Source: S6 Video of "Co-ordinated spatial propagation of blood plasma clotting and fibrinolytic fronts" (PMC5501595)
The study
The authors use an in vitro reaction-diffusion assay to study where and when fibrin clots form and dissolve in a thin, unstirred layer of human blood plasma. Clotting is triggered by a surface carrying tissue factor, and a plasminogen activator, which promotes fibrin breakdown, is mixed into the plasma.

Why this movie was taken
It tests more physiological conditions than the standard platelet-free plasma with immobilized tissue factor. Here recalcified human platelet-rich plasma (set to 300,000 platelets/µl) is supplemented with tissue plasminogen activator (TPA; dose not given in the caption), and the activator is a confluent layer of human fetal lung fibroblasts bearing tissue factor. Single grey-scale view of the measuring cuvette, light scattering at 625 nm: fibrin clot appears bright, liquid plasma black or dark grey. The rectangle at the top is the insert with the activating surface. The recording lasts 30 min in 121 frames, about 15 s apart (calculated); no clock or scale bar is visible.

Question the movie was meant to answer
Does the scattering signal change over time in this plasma, and if so when, where and in which direction relative to the activating surface?

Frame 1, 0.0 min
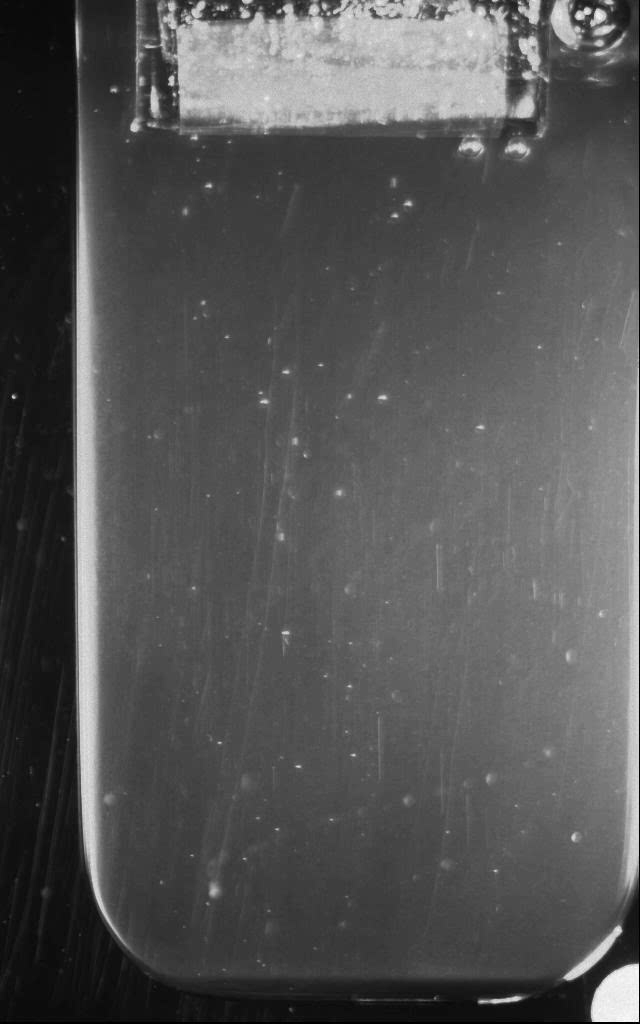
The plasma here is still liquid: the fibroblast-bearing edge of the insert borders dim, evenly scattering fluid with no bright fibrin layer. Platelets probably raise this background, since 300,000 per µl scatter light even before any clot exists, so fibrin will have to be judged as a rise above it. The strong scattering inside the insert was there from the start and is not evidence of clot.

The fibroblasts stand in for the cells beneath a damaged vessel wall. Their tissue factor binds factor VIIa and activates factors X and IX. From other work, factor Xa makes the first thrombin at the surface, while diffusing factor IXa and thrombin's feedback through factors XI, VIII and V carry clotting into the unstirred plasma. Activated platelets supply the phosphatidylserine membrane on which these enzyme complexes assemble, and thrombin cuts fibrinogen into polymerizing fibrin.

The dissolved TPA sets up the opposing reaction. It activates plasminogen poorly in free solution but far better on fibrin, so the growing clot should promote the plasmin that digests it, against the inhibitors PAI-1 and α2-antiplasmin, some of it released by platelets. The experiment asks where fibrin forms, how far it spreads from the cells, and whether and where it dissolves.

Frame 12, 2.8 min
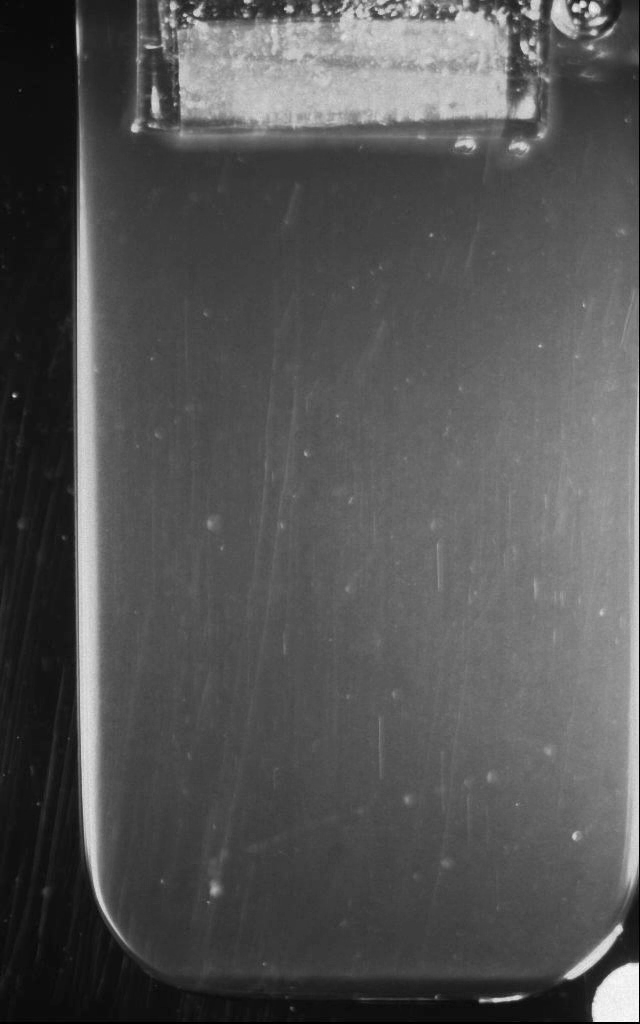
Fibrin has begun to polymerize against the fibroblasts: a thin bright rim appears along their edge by about 1.5 min, then brightens and thickens slightly through 2.8 min. A fainter halo also borders the side of the insert near the two bubbles, so some tissue factor or freshly made thrombin probably acts there too. The plasma farther away keeps its original dim scattering, so clotting is still local.

The lag of a minute or more fits the time the cells' tissue factor–VIIa needs to make enough factor Xa, and hence thrombin, to overcome inhibitors such as TFPI and antithrombin. At this stage thrombin probably comes mainly from this surface-bound reaction, before feedback on platelet membranes carries it outward. Platelets clumping at the cells could add to the rim, since scattering cannot separate them from fibrin.

The rim shows no loss of signal, so any plasmin generated by TPA on this new fibrin has not visibly outpaced its formation.

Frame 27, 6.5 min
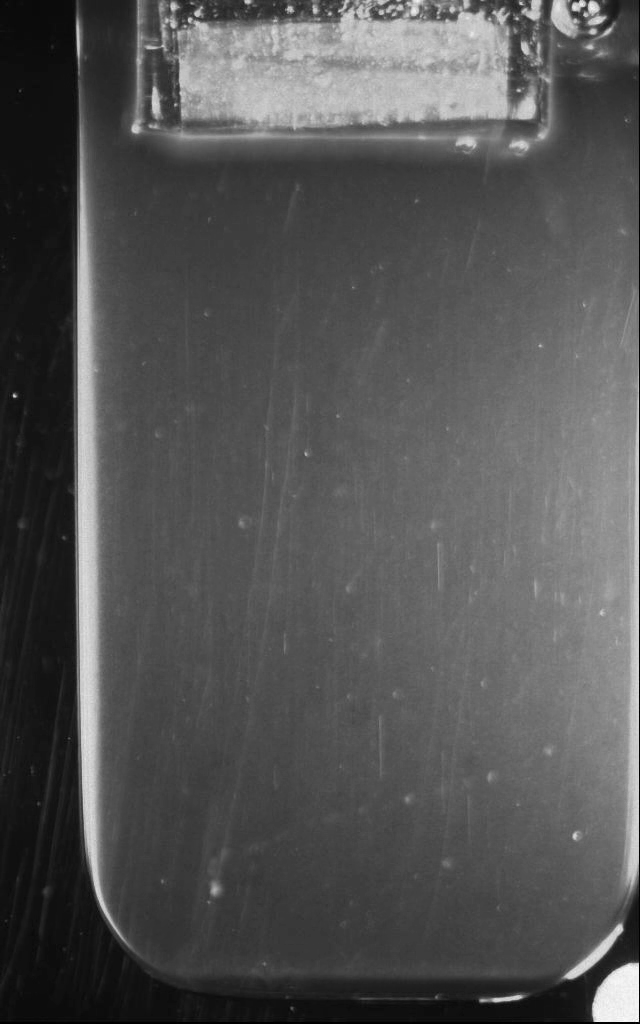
The fibroblast-triggered clot is now growing outward into the plasma. Its bright fibrin rim brightens and becomes clearly deeper between 2.8 and 6.5 min, gradually and fairly evenly along the cell edge, and the halo around the side of the insert near the bubbles strengthens too. Beyond this, the plasma is still dim. Small particles keep drifting through it, mostly toward the insert but some away from it, so it is still liquid and slowly circulating rather than perfectly still.

Thrombin is probably now reaching beyond the cell-bound reaction. It can diffuse only a short way before antithrombin captures it, so continued advance usually requires new thrombin at the front, from factors IXa–VIIIa and Xa–Va on activated platelets. The layer is still thin enough, though, that diffusion of thrombin and factor Xa from the fibroblasts, helped by slow currents, could explain it.

The oldest fibrin, next to the cells, stops brightening at about 5.8 min and is a few per cent dimmer by 6.5 min. This may be the first sign that plasmin is catching up with polymerization there, although so small a drop could also come from rearrangement of the fibrin.

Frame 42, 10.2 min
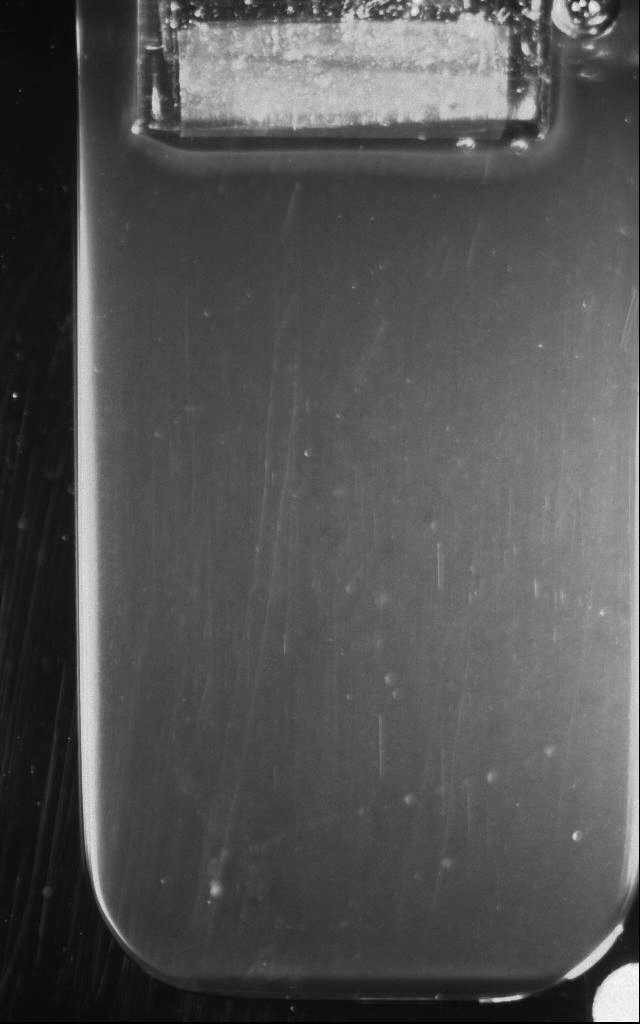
Fibrin next to the fibroblasts is now being lost while the clot's outer edge still creeps into the plasma. The bright line along the cells has lost about a quarter of its brightness by 7.8 min, a dark gap opens by 8.5 min, and the gap widens through 10.2 min, also around the side of the insert. What remains is a detached, somewhat dimmer band.

The simplest reading is that plasmin has gained the upper hand where fibrin is oldest. That fibrin has had longest to bring TPA and plasminogen together, and plasmin exposes C-terminal lysines that bind more plasminogen, so lysis accelerates after a lag and follows the clotting front outward.

Platelet contraction could also peel the clot off the cells, but the outer edge advances rather than pulling inward, and in the same study's platelet-free plasma over fibroblasts a similar band detaches, so contraction is not required. The gap here is darker than the original plasma, whereas in that platelet-free case it only returns to its starting level. The extra darkening therefore probably reflects platelets that were trapped in the fibrin or changed by activation.

Far from the cells, a faint speck in mid-plasma drifts toward the insert, slowing and brightening, and a faint streak appears near the far end by about 9.5 min. These may be the first clots or platelet aggregates that do not depend on the fibroblasts.

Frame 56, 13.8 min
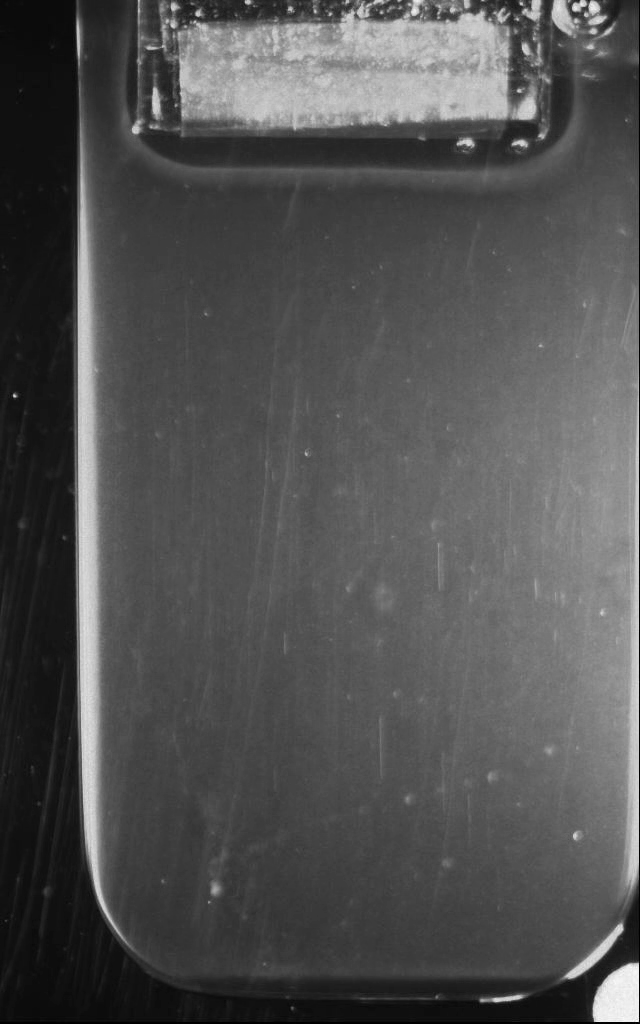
Clotting and lysis now travel outward together, with plasmin clearing the back of the fibrin band while new fibrin forms at its front. From 10.2 to 13.8 min the dark gap widens steadily, both in front of the fibroblasts and around the sides of the insert. The outer edge also advances, but by about a fifth less than the inner edge retreats, so the band moves away from the cells and becomes roughly a sixth thinner. Plasmin is therefore removing fibrin somewhat faster than thrombin adds it.

Each patch of fibrin probably lasts only minutes before the TPA and plasminogen bound to it make enough plasmin to dissolve it. The front continues despite losing its fibrin link to the cells, which suggests, without proving, that factors already in the plasma sustain thrombin production on activated platelets. Soluble clotting factors could still diffuse across the lysed gap.

Contraction alone would not explain the advancing outer edge, though it may help thin the band and sharpen its bright inner border, where platelets swept from the dark zone could be collecting. Scattering cannot tell these from fibrin.

The mid-plasma speck comes to rest by about 12 min and widens into a small bright spot, while the far-end streak brightens and a faint dim patch forms at the opposite side wall. Local clotting or platelet aggregation has probably started at these sites without contact with the cells.

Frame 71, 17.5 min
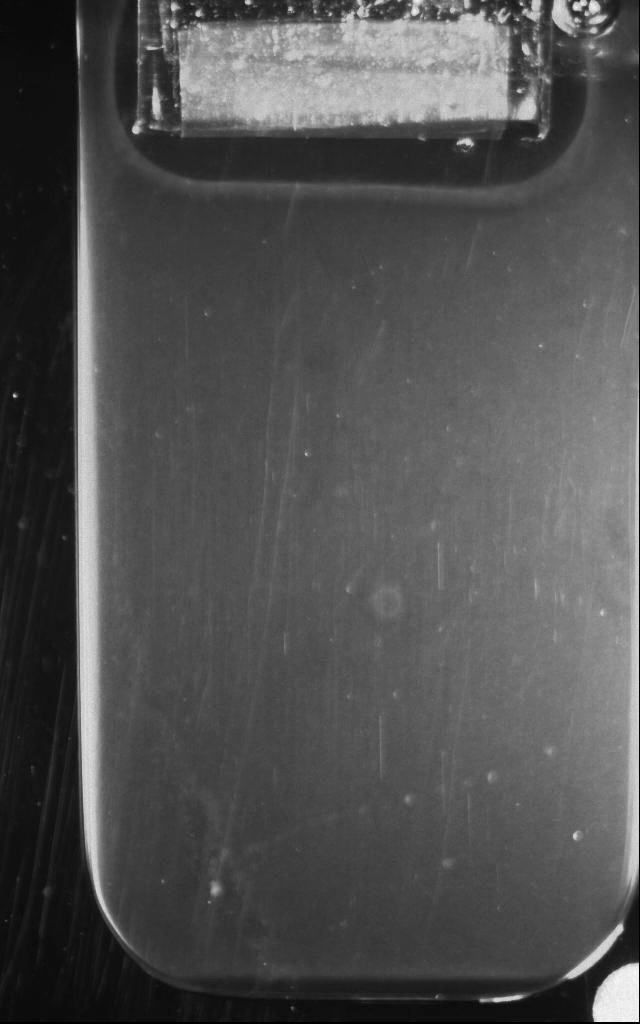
Lysis keeps a slight lead over clotting. The fibrin band keeps moving away from the fibroblasts, but from 13.8 to 17.5 min its inner edge retreats steadily while its outer edge advances somewhat less, so the band thins by roughly another tenth. Plasmin is therefore probably dissolving fibrin slightly faster than thrombin is adding it. TPA and plasmin set free from dissolved fibrin may help by rebinding the next layer. Platelet contraction could also compact the band, sharpening its inner border. The plasma just ahead of the band dims a little before fibrin arrives, perhaps as platelets there respond to diffusing thrombin.

The gap stays dark, so the fibroblasts are not visibly building a second clot even though their tissue factor probably remains. The likeliest reason is that local fibrinogen was used up by the first clot, and plasmin may degrade any that diffuses back. Inhibition of tissue factor–VIIa by TFPI could contribute.

The distant plasma shows no general brightening, but it is no longer uniform. The mid-plasma spot widens into a small ring with a dimmer centre, the far-end streak extends along the side wall, and the dim patch at the opposite wall grows. These may be small spontaneous clots; such activator-independent clots occur in other plasmas in this kind of assay, through factors IXa and XIa and contact-activating microparticles (PMC3909194). Platelet aggregates could look similar.

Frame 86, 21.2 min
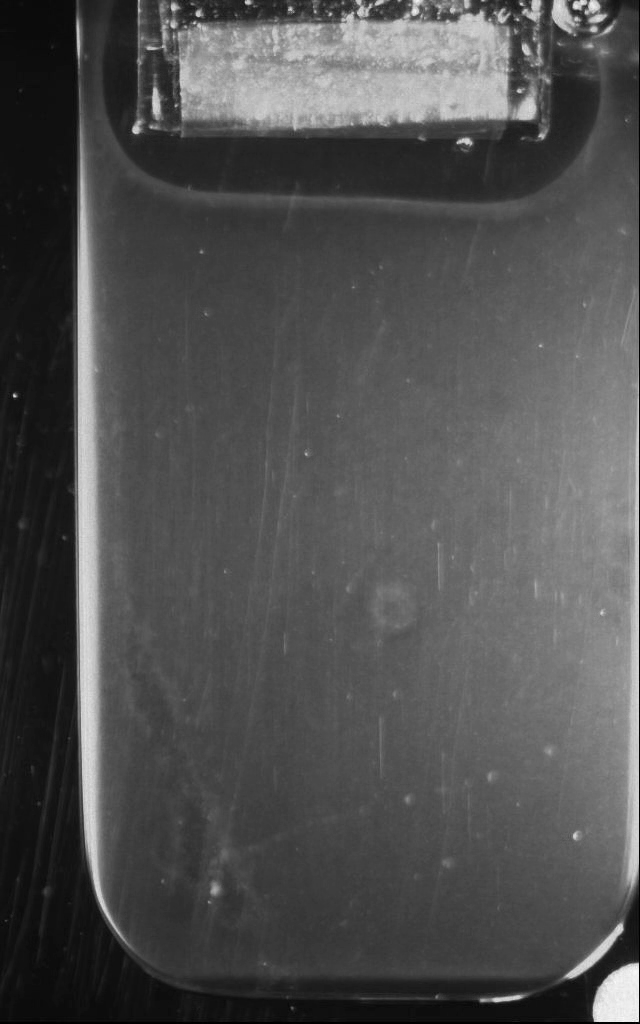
The fibrin band keeps travelling away from the fibroblasts as a clotting front followed by a lysis front. From 17.5 to 21.2 min its inner and outer edges advance steadily by similar amounts, a little more slowly than before. The band's depth hardly changes, but the scattering it carries still falls, so plasmin has not overtaken new fibrin formation though the band holds less fibrin, fewer platelets, or both. The cleared zone also widens around the insert's sides and stays dark, with no second clot at the cells.

The separate foci in the distant plasma keep growing. The mid-plasma ring widens around a slightly dimmer centre and gains a faint dim border outside it. Near the far end, the streak lengthens, and a dark core opens between its bright edges. These may be small spontaneous clots, seeded by contact activation or procoagulant platelet fragments, that lyse from their oldest part outward as the main band does. In the same study, similar rings form in platelet-rich plasma triggered by immobilized tissue factor, so they do not need fibroblasts. Local platelet aggregation and clearing could look similar.

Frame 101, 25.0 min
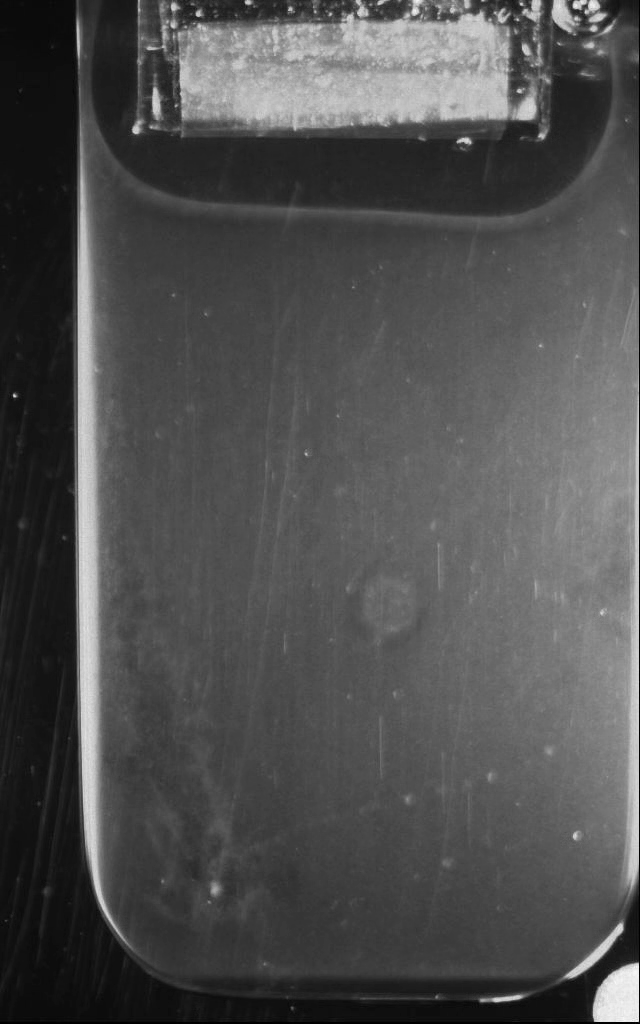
The fibrin band is still advancing, with plasmin clearing its back as thrombin adds fibrin at its front. Between 21.2 and 25.0 min both edges shift gradually away from the fibroblasts by similar amounts, and the cleared zone has nearly reached one of the cuvette's side walls. It remains dark, so fibrin has not visibly re-formed at the cells even though clotting continues farther out.

The mid-plasma focus widens into a mottled disc. Its centre loses roughly half of its extra scattering while the surrounding ring spreads, but the centre is not yet dimmer than the original plasma. This fits either early lysis of its oldest fibrin or a thinning platelet aggregate. A dim border surrounds it, and the plasma just ahead of the main band is also about a tenth dimmer than at the start. Because that dim strip moves with the band, it is not uneven illumination. It has no clear counterpart in the study's platelet-free plasma, so it probably marks platelets that change shape, aggregate or are drawn into the fibrin as thrombin reaches them.

The streak near the far end spreads into dark patches and bright wisps, and the dim patch along the opposite wall enlarges, consistent with scattered wall-associated activation, platelet aggregation, or local clotting and lysis.

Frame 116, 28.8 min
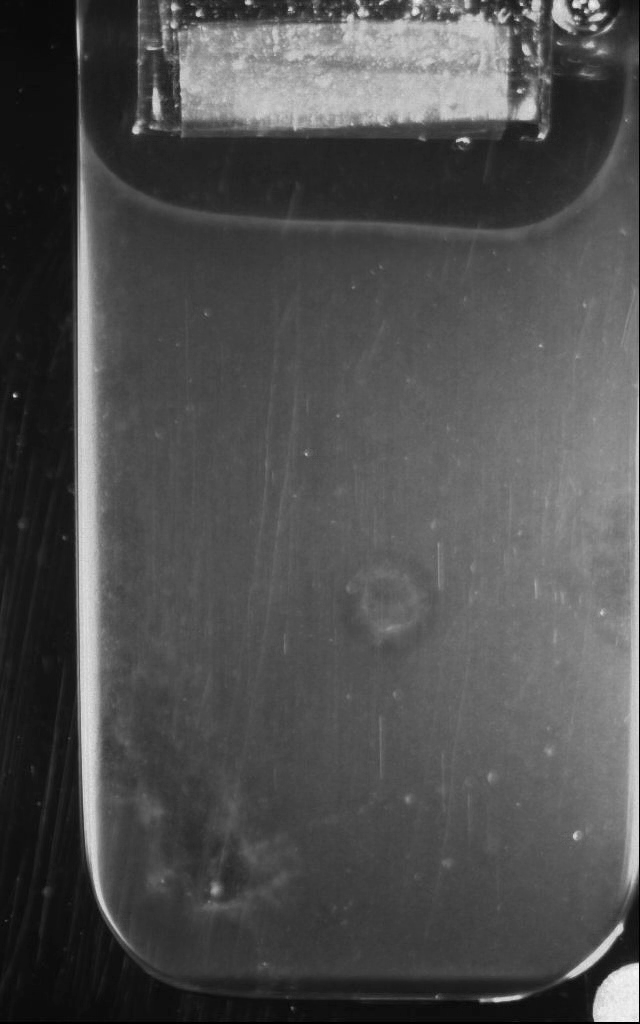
The clot is still moving as a narrow fibrin band, dissolved by plasmin behind and rebuilt by thrombin ahead. From 25.0 to 28.8 min both its edges advance slowly and steadily away from the fibroblasts at nearly constant depth, and the cleared zone now reaches one side wall. No fibrin returns at the cells, so the band remains a travelling pulse, neither stalled nor overtaken by lysis.

The mid-plasma focus widens into a distinct ring. Its centre keeps losing scattering and from about 27 min drops below the level of the original plasma, while part of the rim brightens. This strengthens the reading of a spontaneous clot whose oldest fibrin is dissolving, as in the main band, although the centre stays much less dark than the main cleared zone. The dim halo outside it deepens and resembles the dim plasma ahead of the band, consistent with platelets responding to thrombin at both fronts.

Near the far end, dark patches deepen and spread between bright, irregular edges, and the dim patch along the opposite wall enlarges a little. These could be similar clotting and lysis, but platelet aggregation and contraction remain possible because the centres are only partly cleared.

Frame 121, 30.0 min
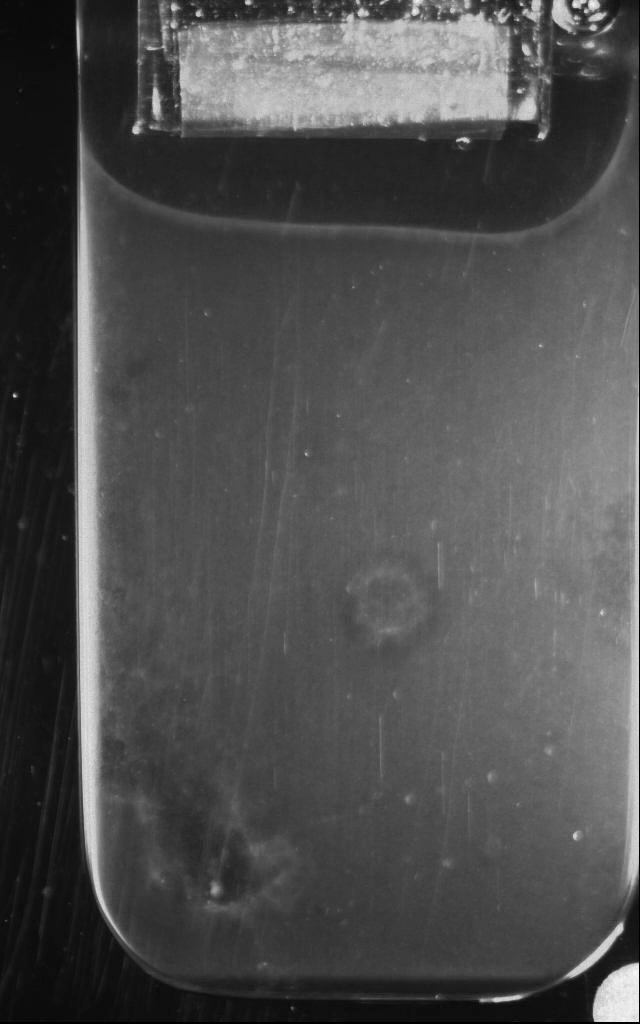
The fibrin band is still travelling as the recording ends, with clotting ahead and plasmin-driven lysis behind. Over this last 1.2 min it creeps only slightly farther from the fibroblasts, at about the same depth, and the cleared zone at the cells stays dark. Neither process has therefore won by 30 min. Probably each new layer of fibrin is both a product of thrombin and the surface on which TPA soon makes the plasmin that removes it, while used-up fibrinogen prevents a second clot behind.

The mid-plasma focus widens a little, its rim spreading around a mottled centre that is now dimmer than the original plasma but far from as dark as the main cleared zone. Central lysis there is therefore likely but incomplete. Near the far end, the dark pocket beside the bright speck deepens and spreads between its bright wisps. These foci show that some activation or aggregation arises away from the fibroblasts, but scattering alone cannot separate fibrin turnover from platelet aggregation or contraction there.

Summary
The fibroblasts' tissue factor starts thrombin generation, and thrombin turns fibrinogen into fibrin. From other work, fibrin then helps TPA activate plasminogen, so each clot promotes its own destruction. The plasma is liquid at first. Fibrin appears along the cells by about 1.5 min and spreads outward through 6.5 min. The fibrin beside the cells is brightest at about 5.8 min, has clearly faded by 7.8 min, and a dark gap opens by 8.5 min, probably as plasmin overcomes its inhibitors where fibrin is oldest. Clotting and lysis then move outward together, leaving a fibrin band that travels away from the insert until 30 min. The band loses about 40% of its depth between 10.2 and 30 min, mostly before 17.5 min, so lysis leads slightly at first and then the two fronts move at nearly the same pace. The cells build no visible second clot. From about 9–10 min, separate foci grow in mid-plasma and near the far end, probably through activation independent of the fibroblasts.

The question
Yes, scattering changes over time, and the movie shows when, where and in which direction clearly. It rises at the activating surface (1.5–6 min), falls there from about 6.5 min, and then forms a bright band moving away from the surface with a dark zone widening behind it (compare 6.5, 10.2, 17.5 and 30.0 min). The foci from about 9–10 min are exceptions with no clear direction relative to the surface. The mechanism is answered only partly. Coupled clotting and lysis fit best: in the same study, platelet-free plasma with TPA over fibroblasts also forms a detached travelling band, so platelet contraction is not required, and patient plasma without an activator keeps its clot attached and growing. That second comparison is not matched to this plasma, so a TPA-free platelet-rich control over fibroblasts is still missing here. Without a scale bar the movie gives no absolute speed.

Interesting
1. The cleared zone becomes about 40% darker than the starting plasma (0.0 against 17.5–30.0 min). The study's other platelet-rich movie also shows this, but its platelet-free movies do not, so it very probably depends on platelets. Whether they are swept into the band, clumped or changed by activation is open. Labelled platelets and fluorescent fibrinogen, with contraction blocked by blebbistatin, would separate these.

2. The fibroblasts do not visibly clot the plasma again after lysis. Fibrinogen may be used up or degraded, or TFPI may silence tissue factor. Immobilized tissue factor with TPA shows no second clot either, so the cells themselves are not the special cause. Depletion seems likeliest, with moderate confidence. Adding fibrinogen to the cleared zone, blocking TFPI, or imaging a fluorogenic thrombin substrate would distinguish them.

3. The mid-plasma focus starts as a drifting speck, stops by about 12 min, and grows into a bright-rimmed ring with a dim halo by 30.0 min; a dim strip also travels ahead of the main band. The focus may be a spontaneous clot, of the kind linked elsewhere to factors IXa and XIa and contact-activating microparticles (PMC3909194), lysing from its centre. The dimming may be platelets responding to thrombin, since the platelet-free movies lack a clear strip. Confidence in central lysis is moderate, because the centre falls below the starting plasma but is only partly cleared. Inhibiting factor XIIa would test contact activation, omitting TPA would test lysis, and a platelet calcium dye would test the halo.

